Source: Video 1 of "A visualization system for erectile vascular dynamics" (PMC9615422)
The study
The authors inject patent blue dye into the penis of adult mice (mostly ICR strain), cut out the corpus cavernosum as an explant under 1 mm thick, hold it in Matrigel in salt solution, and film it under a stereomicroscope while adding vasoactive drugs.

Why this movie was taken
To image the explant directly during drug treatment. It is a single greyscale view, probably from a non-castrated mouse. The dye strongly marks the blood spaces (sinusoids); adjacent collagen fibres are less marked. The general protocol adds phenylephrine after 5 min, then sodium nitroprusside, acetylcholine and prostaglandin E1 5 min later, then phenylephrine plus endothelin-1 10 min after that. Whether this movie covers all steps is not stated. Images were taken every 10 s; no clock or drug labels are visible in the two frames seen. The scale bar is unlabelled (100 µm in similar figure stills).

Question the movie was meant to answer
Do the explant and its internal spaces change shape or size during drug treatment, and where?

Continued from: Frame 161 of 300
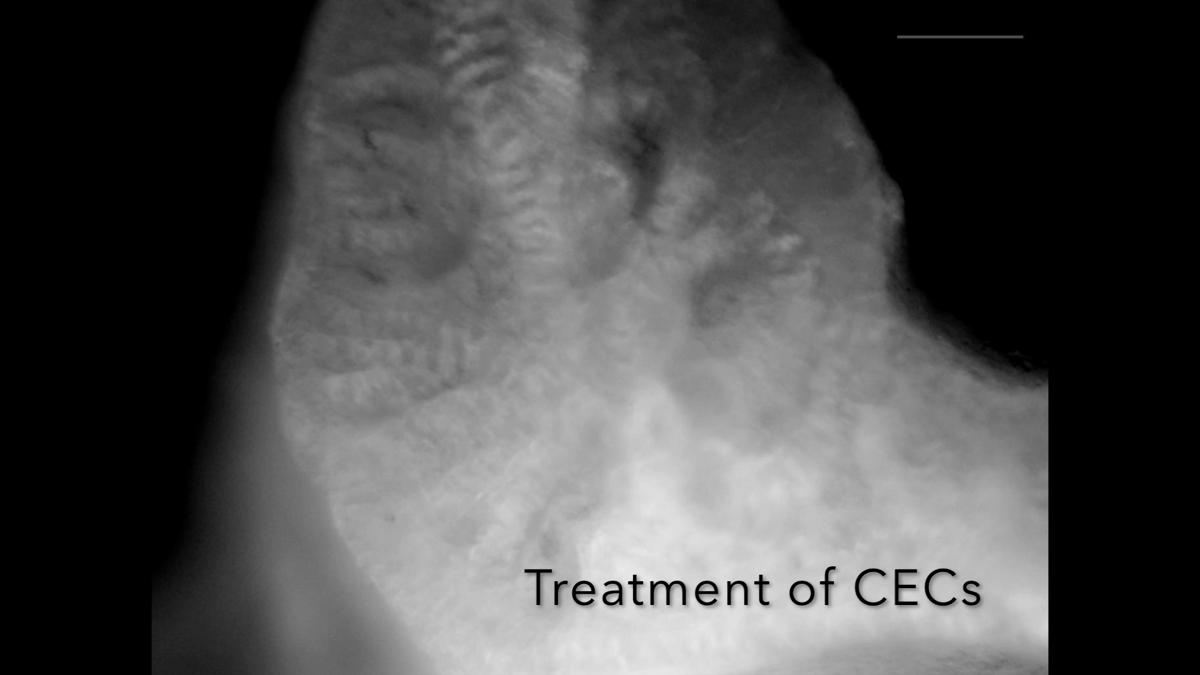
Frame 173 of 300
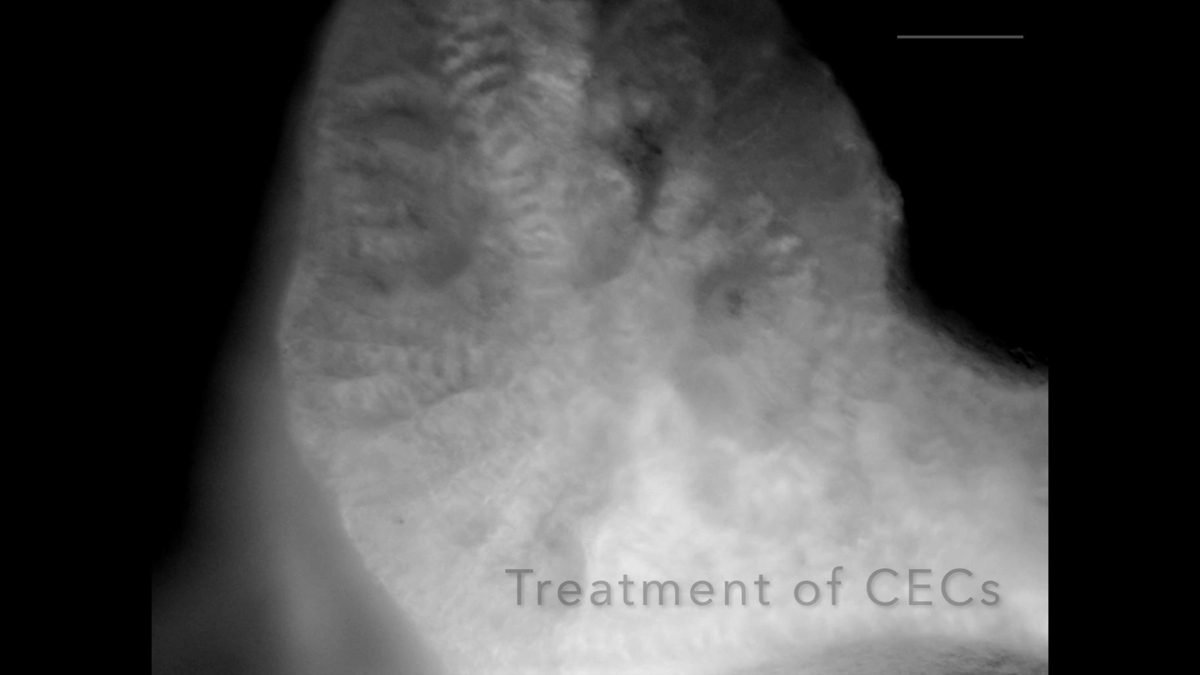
The trabecular muscle keeps contracting, but more slowly, as if approaching a new balance between its force and the matrix's resistance. The convex margin comes in gradually by about another 1.5% of tissue width, which leaves the explant about 1.5% narrower than at the start and its convex rim about 5% shorter. Contraction has therefore gone past the starting shape rather than only cancelling the spread. The large pocket moves about half as far as the margin, while the central cleft and opposite margin barely shift, so most of the shortening is still on the convex side.

In the small central pocket a speckled dark patch appears, first faintly and then more clearly. It lies where the small inner spot was, not where the original core lay, and is much paler than that core, so the pocket has not regained its first appearance. Narrowing walls or a shift in depth could both produce it.

The kinked slit by the lens-shaped space disappears and the slit nearer the apex fades. They may have closed, but loss of focus is as likely. The lens-shaped space and large pocket narrow slightly more but stay visible, so contraction has not shut every space.

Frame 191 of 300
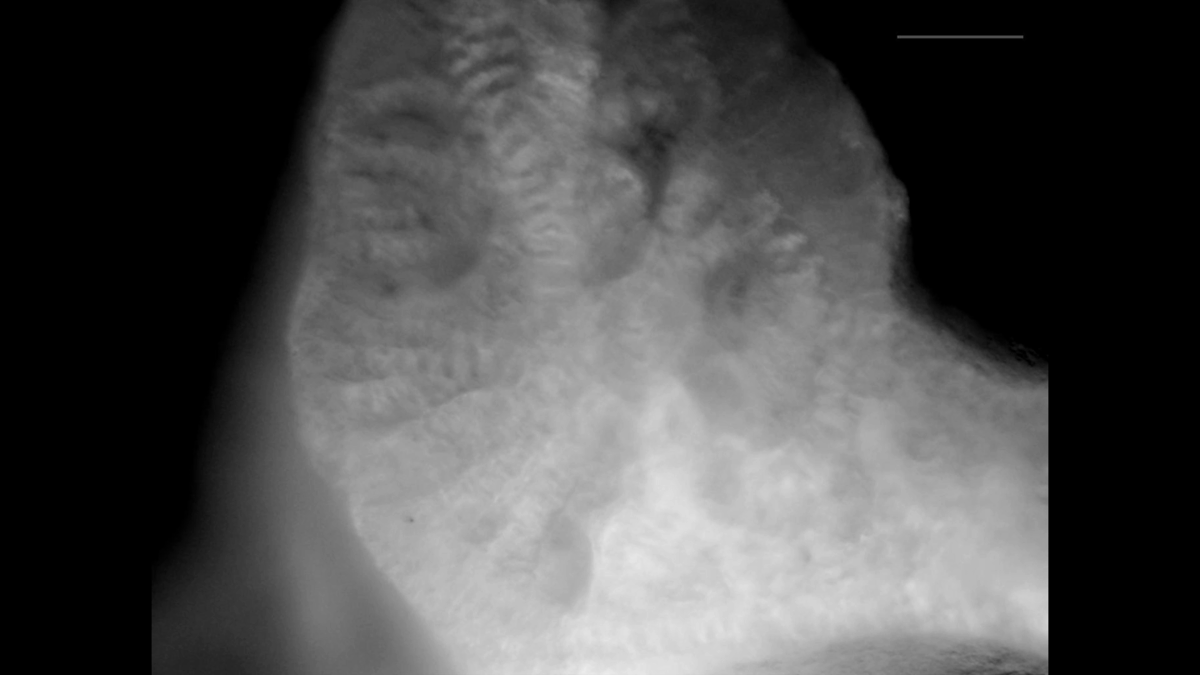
The trabecular muscle is probably still contracting, but slowly, and the pull now reaches the core. The convex margin gradually moves inward by another 1.5% or so of tissue width; the large pocket, the dark speck and the central cleft move almost as far, so the rim travels nearly as a block instead of shortening. The opposite margin shifts about half as far the same way, leaving net shortening under 1%, mostly beyond the cleft. Deeper muscle may be joining as constrictor penetrates, though some sliding in the gel is possible. The explant is now about 2% narrower than at the start, with its convex rim almost 6% shorter, as if constrictor tone exceeds the starting tone.

The large pocket and lens-shaped space hold their narrowed size, and a dark spot between the large pocket and the margin looks clearer, so these spaces are not closing further. The dark patch in the small central pocket fades a little without any recoil of the tissue, so its darkness follows focus or depth at least as much as tone.

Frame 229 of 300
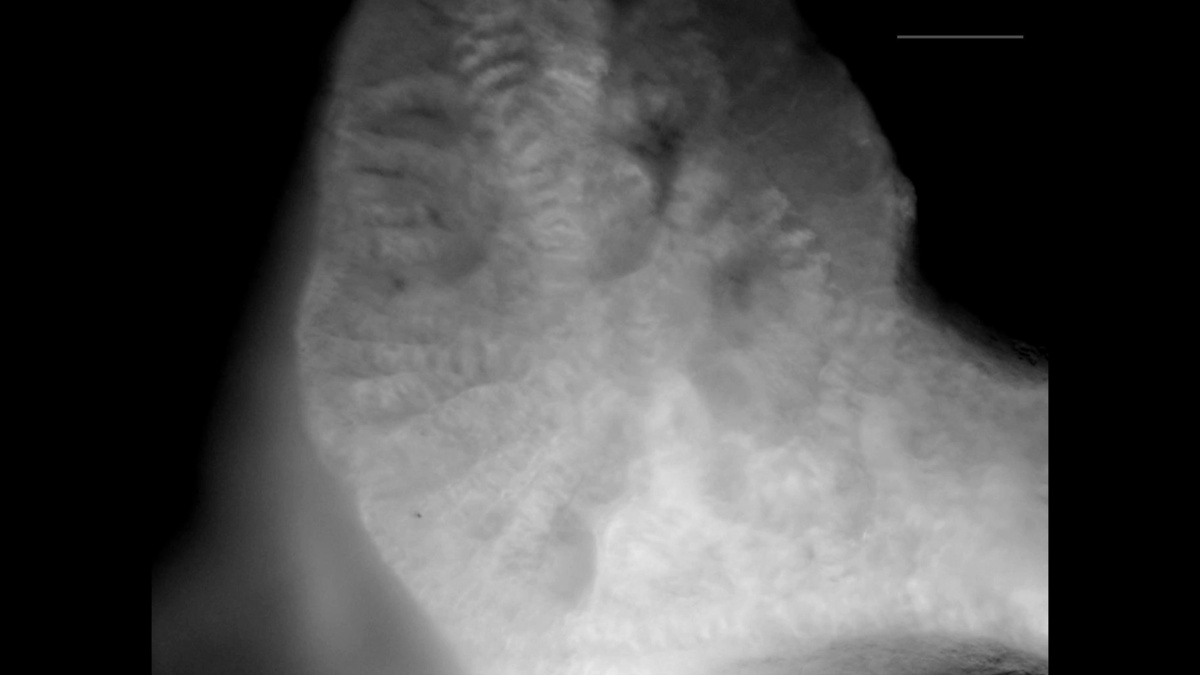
The trabecular muscle is probably holding its contraction, with little further shortening across the explant. The convex margin creeps inward by another 1.5% or so of tissue width, but the large pocket, central cleft and opposite margin move almost as far the same way, leaving a net change below about 0.5%, too small to call active shortening. The arm of tissue opposite barely moves at its far end, so the main body is being carried toward it. Muscle or collagen in that arm may be pulling, but sliding in the Matrigel would look the same.

The absence of recoil suggests sustained tone, as expected if the constrictor remains present, although passive resistance could also hold the shape. The large pocket and lens-shaped space stay open, with sharper slits and a clearer crease near the convex margin. The crease may be rim tissue folding under compression, but the small central pocket's core also darkens again, so a focus change remains likely. Collagen stays crimped, and no sinusoid clearly closes.

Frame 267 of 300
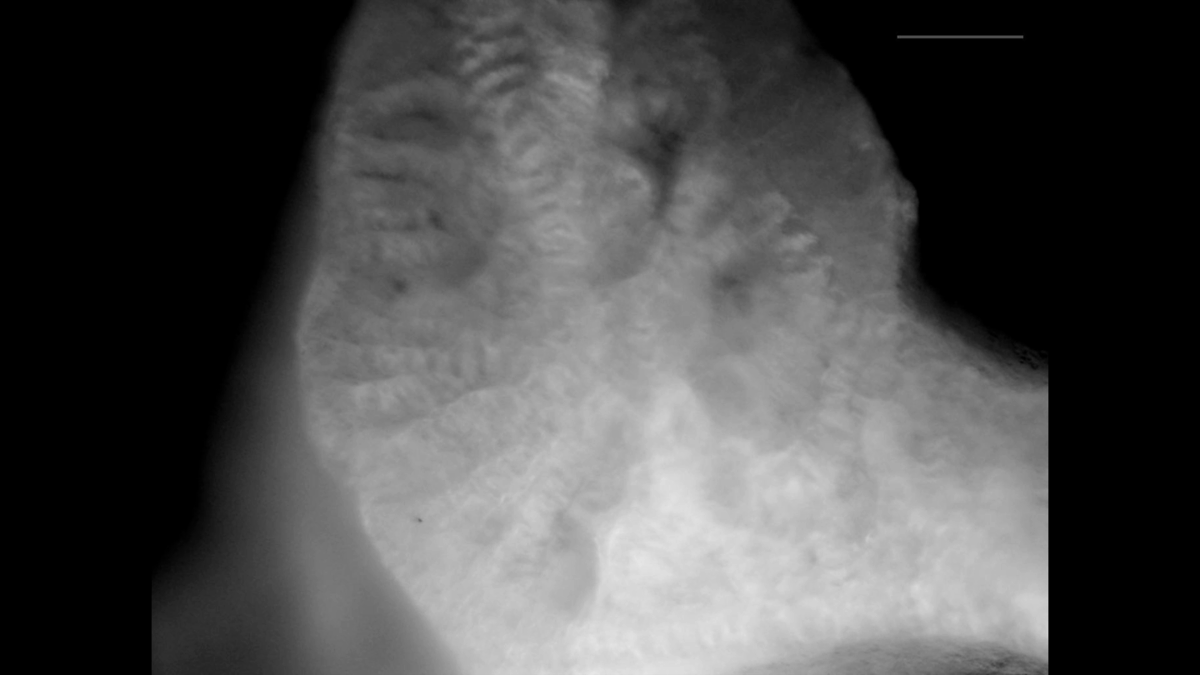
The trabecular muscle is probably holding its contraction at a plateau. The convex margin and central cleft stay almost in place and the opposite margin shifts by only a pixel or two, so net shortening has stopped without recoil. The inward creep of the whole body has stopped too. In cavernosal strips contracted with phenylephrine, Rho-kinase inhibitors cause relaxation, so Rho-kinase, which limits myosin dephosphorylation, helps hold the force (PMC3328245). In smooth muscle generally, slowly cycling cross-bridges hold force at low energy cost. That would fit here, but matrix set in its shorter shape could look the same.

The only consistent movement is small and lengthwise: the slit, the dark spot near the large pocket, the cross-banded collagen, the speck, the lens-shaped space and the opposite margin all shift together by under 1% of tissue width. Because every part moves alike, this is probably the whole sample sliding or settling in the gel, not a change in strain. The slit and dark spot persist, and the lens-shaped space and large pocket stay open at their narrowed size, so sustained tone has not closed these spaces.

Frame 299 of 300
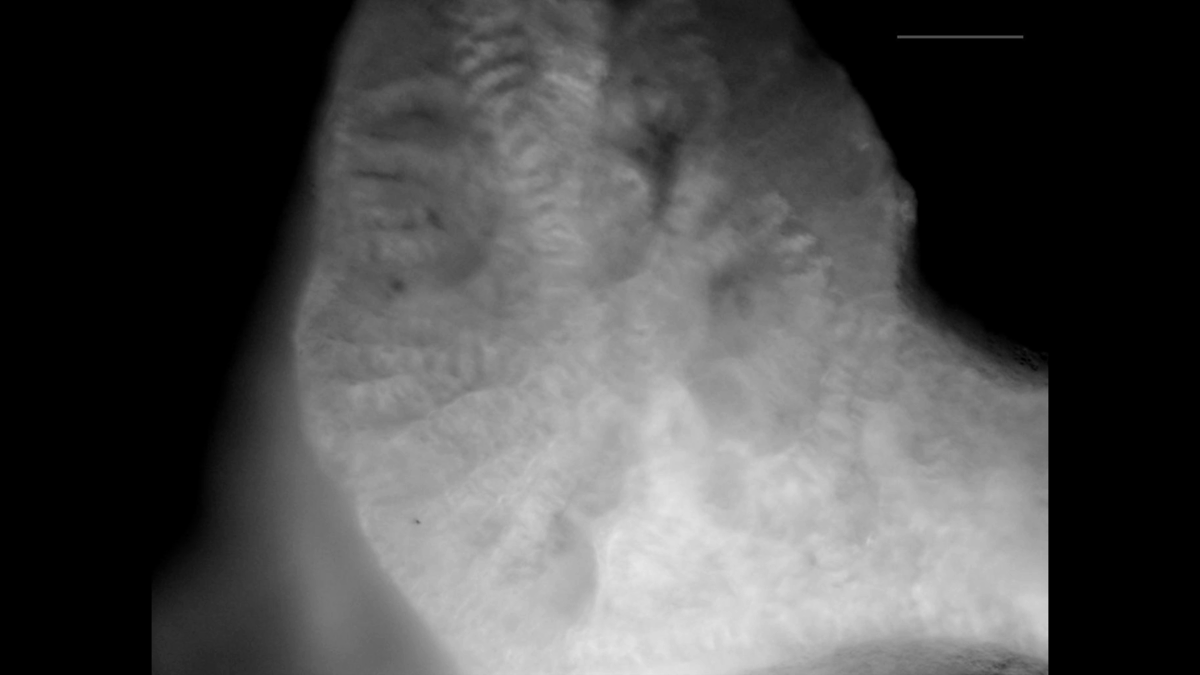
The trabecular muscle still holds most of its contraction, but the tissue has begun to yield very slightly. The convex margin creeps back outward by about 0.5% of tissue width, mostly around its apex. The dark speck and the dark spot near the large pocket follow most of the way, the central cleft about half as far and the opposite margin least, so net widening is only about 0.3%, and the convex rim does not lengthen again. This slow, graded movement resembles a weak version of the earlier spread, with a small shared shift. Muscle tone may be fading a little, perhaps through receptor desensitisation, but viscoelastic creep or settling in the gel would look the same.

The slit and large pocket stay open, and the lens-shaped space only blurs. Across the movie, the convex side widened and lengthened under the first caption and shortened both ways under the second, which fits reversible changes in muscle tone. The large pocket widened and then narrowed to well under half its greatest outline, and the lens-shaped space lengthened and then shortened, so internal spaces changed size with the tissue, though neither closed. Without blood pressure none could be expected to fill as in erection.

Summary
In the corpus cavernosum, trabecular smooth muscle works against an elastic, collagen-rich matrix: contraction draws the sponge in, and relaxation lets it spread. This explant has no blood pressure, so shape reports mainly tone and recoil. No clock is shown; the 300 frames hold 120 distinct images, so at one per 10 s the movie spans about 20 minutes, with the two captions close to 10 minutes apart.

The tissue was nearly still until about frame 20, after the "RECs" caption. It then widened by almost 5% and lengthened along its convex rim by a similar amount, fastest around frames 30–45, and reached a plateau by frames 117–151, probably as muscle lost tone. From frame 154, under "CECs", it shortened in steps, was back to its starting width by frame 161, and was about 2% narrower and 6% shorter along the rim by frame 191. It held this, with slight yielding by frame 299. The reversal fits relaxing then constricting drugs better than swelling alone. A second explant filmed in the same study behaves the same way: its outline drifts by under 1% before the RECs caption, grows by about 6–7% after it, and returns to its starting size after CECs.

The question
The movie answers in large part. The explant clearly changes size: frames 1, 79 and 191 show it spreading and then contracting, in width and length, mostly in the band on the convex side that holds the large pocket, with little strain across the central folded tissue. Internal spaces change too. The dark outline of the large pocket grows by about 30% by frame 79, then falls to about a third of that by frame 173; the lens-shaped space lengthens by about 15%, then shortens to about half its greatest length and arches. Tissue texture stays about as sharp through the contraction, so blur alone does not explain the narrowing, though depth changes may add to it. The small central pocket is less clear, because its dark core also changes with depth. No large space closes completely. The captions never name drugs, so no change can be assigned to a particular one, and neither film includes a vehicle control.

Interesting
The stretch is not uniform. The outermost rim, from the margin to the dark spot, hardly lengthens during the spread, whereas the strip between that spot and the central folds lengthens by nearly a fifth. Compliant sinusoid walls may take up most of the change, or this strip may hold more responsive muscle. I am fairly sure of the pattern, not the cause. Strain mapping with actin and collagen staining would separate these.

Contraction is faster than relaxation. The spread takes about two minutes from the caption to reach half its size, whereas the contraction reverses all of the widening in about 30 s. Drug entry, receptor signalling or slow elastic recoil could explain this; adding both mixtures at matched flow, in either order, would test it.

The final width is below the initial width. The film starts almost at the first caption, so the tissue may already be contracted by the protocol's earlier phenylephrine, with the later constrictors exceeding it. Confidence is moderate, since tilt or settling could mimic a 2% difference. Filming from before phenylephrine would settle this.

Collagen stays crimped even at the longest length (frames 79–151), with no measurable change in fold spacing, so something other than taut fibres probably limits the spread. Deeper fibres are unseen; second-harmonic imaging during drug treatment could measure uncrimping.

